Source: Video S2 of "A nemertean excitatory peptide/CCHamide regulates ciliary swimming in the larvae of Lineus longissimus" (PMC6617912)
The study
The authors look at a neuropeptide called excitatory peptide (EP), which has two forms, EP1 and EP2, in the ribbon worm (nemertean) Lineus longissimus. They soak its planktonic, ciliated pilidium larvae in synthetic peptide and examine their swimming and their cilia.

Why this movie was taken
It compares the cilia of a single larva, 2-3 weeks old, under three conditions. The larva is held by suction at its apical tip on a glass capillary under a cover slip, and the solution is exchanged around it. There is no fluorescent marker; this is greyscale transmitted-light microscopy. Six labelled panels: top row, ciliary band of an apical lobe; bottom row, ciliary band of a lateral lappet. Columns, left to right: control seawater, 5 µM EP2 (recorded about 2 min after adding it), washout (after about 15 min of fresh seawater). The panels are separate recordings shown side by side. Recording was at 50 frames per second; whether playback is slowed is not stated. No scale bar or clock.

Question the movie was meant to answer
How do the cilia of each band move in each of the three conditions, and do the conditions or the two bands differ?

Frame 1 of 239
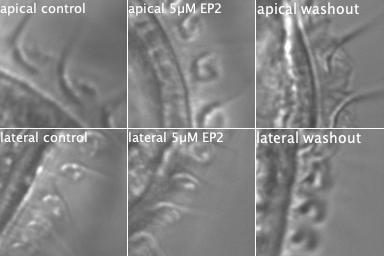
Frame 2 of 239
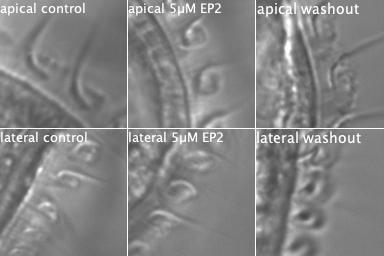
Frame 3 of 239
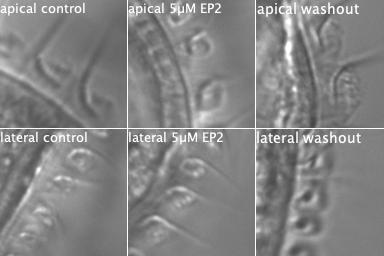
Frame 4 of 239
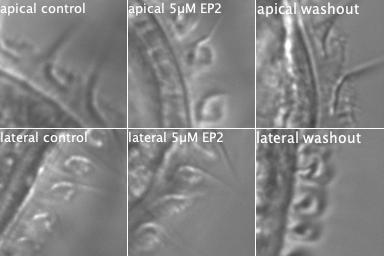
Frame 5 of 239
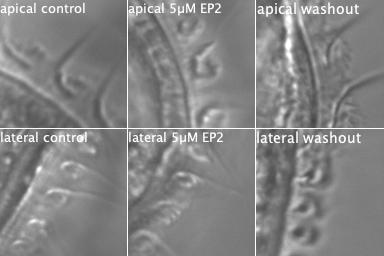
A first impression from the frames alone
EP2 reverses which band is faster. Frames and notes: in control the apical band runs slower than the lateral band (about 10.9 against 11.5 per second at 20 ms per frame), in EP2 it runs faster (12.6 against 11.6), and after washout the two are nearly equal. Inference: a peptide acting on one region changes the balance of flow between the apical lobe and the lappets, which could alter swimming attitude or shift effort between swimming and feeding, not just speed. The lateral band may lack the receptor, have weaker nerve access, or already be near its ceiling.

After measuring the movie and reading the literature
Peptide evens out two larval ciliary bands
In this one worm larva a neuropeptide makes the normally slower upper band of cilia overtake the lower band, but in the paper's 12 larvae it usually only closes the gap (about 3 of 12 switch order), as the authors largely reported.

The decisive test, filming both bands of a larva at once, cannot be run from these files, and the general claim that EP2 reverses which band is faster came out against: by my reading of the paper's own plot, only 3 of 12 larvae switch order, and 1 of 12 by a wide margin.

The pilidium swims with cilia along its apical lobes and its lateral lappets. In the one filmed larva the apical and lateral beat rates are 10.99 and 11.57 per second in control, 12.60 and 11.67 in EP2, and 10.91 and 11.16 after washout. The EP2 order is firm within the clips, because short windows do not overlap. The control order has the same sign by two methods, but the lateral clip is weak, its windows overlap the apical ones, and the tissue moves during it. The apical EP2 rate itself wanders by about one beat per second.

Neither other movie can test this. Video S1 shows dots, and cilia in Video S3 beat too near the sampling limit.

The source paper reports the main point. Lappet cilia are faster in control, and peptide 'cancelled this difference', with p = 0.35 between bands in EP2. I read the 12 larvae from Fig. 5f by eye. Apical cilia gained more than lateral cilia in 12 of 12 (means 1.49 and 0.87, p = 2e-4), and the gap shrank in 11 of 12. Yet lateral cilia still led by more than 0.1 in 7 of 12 under EP2. Reading noise leaves the gain difference intact; if the lines were matched wholly at random it weakens to a median p of 0.03.

What is seen is unequal gain. Its cause is untested. A missing receptor or nerve supply fits poorly for EP2, since lappet cilia speed up (p = 1.8e-4) and a faint EP nerve lies under the lappet band; but EP1 did not significantly raise the lateral rate (p = 0.092), so lower sensitivity remains open. A ceiling also fits poorly: gain did not fall with starting rate, though 12 larvae give a weak test. Flow balance, attitude and feeding were not measured; Fig. 4 shows only an upward shift.

The nearest known work is the source paper itself. The review I opened repeats the control rates without a band-specific peptide effect. All that is left as new is a count of switching larvae and a test of unequal gain, both drawn from a published figure, for 12 EP2 larvae only. I rate it as ordinary.

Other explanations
1. EP2 generally reverses the order (3%). Against: 3 of 12 switch; mean apical minus lateral in EP2 is -0.15, printed p = 0.35; EP1 also leaves no reliable order (p = 0.16, median lateral slightly higher). 
2. Lateral band lacks receptor or nerve access (3% for EP2). Against: lateral cilia rise in EP2 (p = 1.8e-4); a faint EP-positive nerve under the lappet band is shown in Fig. 3f,g after strong amplification. For: with EP1 the lateral rise is not significant (p = 0.092) while the apical is (p = 4.8e-3), and the staining is weak. Reduced sensitivity, rather than absence, is not excluded. 
3. Lateral band nearer a ceiling (10% as mechanism). Against: gain does not fall with starting rate (apical r = 0.21, p = 0.51; lateral r = 0.16, p = 0.61), and band still adds 0.72 (s.e. 0.27) after allowing for starting rate; some lateral rates exceed 12.7. n = 12 per band is small, so this is weak evidence. 
4. In the filmed larva the switch reflects when each clip was taken (10%). For: drift within clips. Against: no overlap between bands in EP2. 
5. Artefact or unequal frame rate (2%). Against: no duplicated frames. An unequal frame rate between panels cannot be tested.

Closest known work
Nearest: PMC6617912 (source, opened): same bands, peptide and larvae; reports loss of the difference, plots the individuals. Left as new: only the count of larvae that switch (3 of 12) and an explicit test of unequal gain (12 of 12), both read from its own figure.
PMC7017327 (review, opened at passages): repeats 9.6 apical and 10.3 lateral and that EP1/EP2 raise beat frequency; no band-specific effect in the passages read.
PMC3751302 (opened at passages): pilidium lobes, lappets and one nearly continuous band; no band-by-band peptide effect in the passages read.
PMC11412693 (opened at passages): pressure raises annelid prototroch beat and upward swimming; other animal and stimulus.
PMC3670813 and PMC5531833: listed in searches, not opened.

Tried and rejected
Video S3 as a simultaneous test: coarse binning lost the signal; finer binning gave apical 24.3 and lappet 22.2-22.9 on a 50 per second scale, aliasing possible. Matching the filmed larva to one Fig. 5f line: no line fits all six rates. Ceiling by regression on starting rate: no relation. First per-pixel run returned nothing, redone. Additional file 5 unavailable. EP1 individuals were viewed but not digitised.

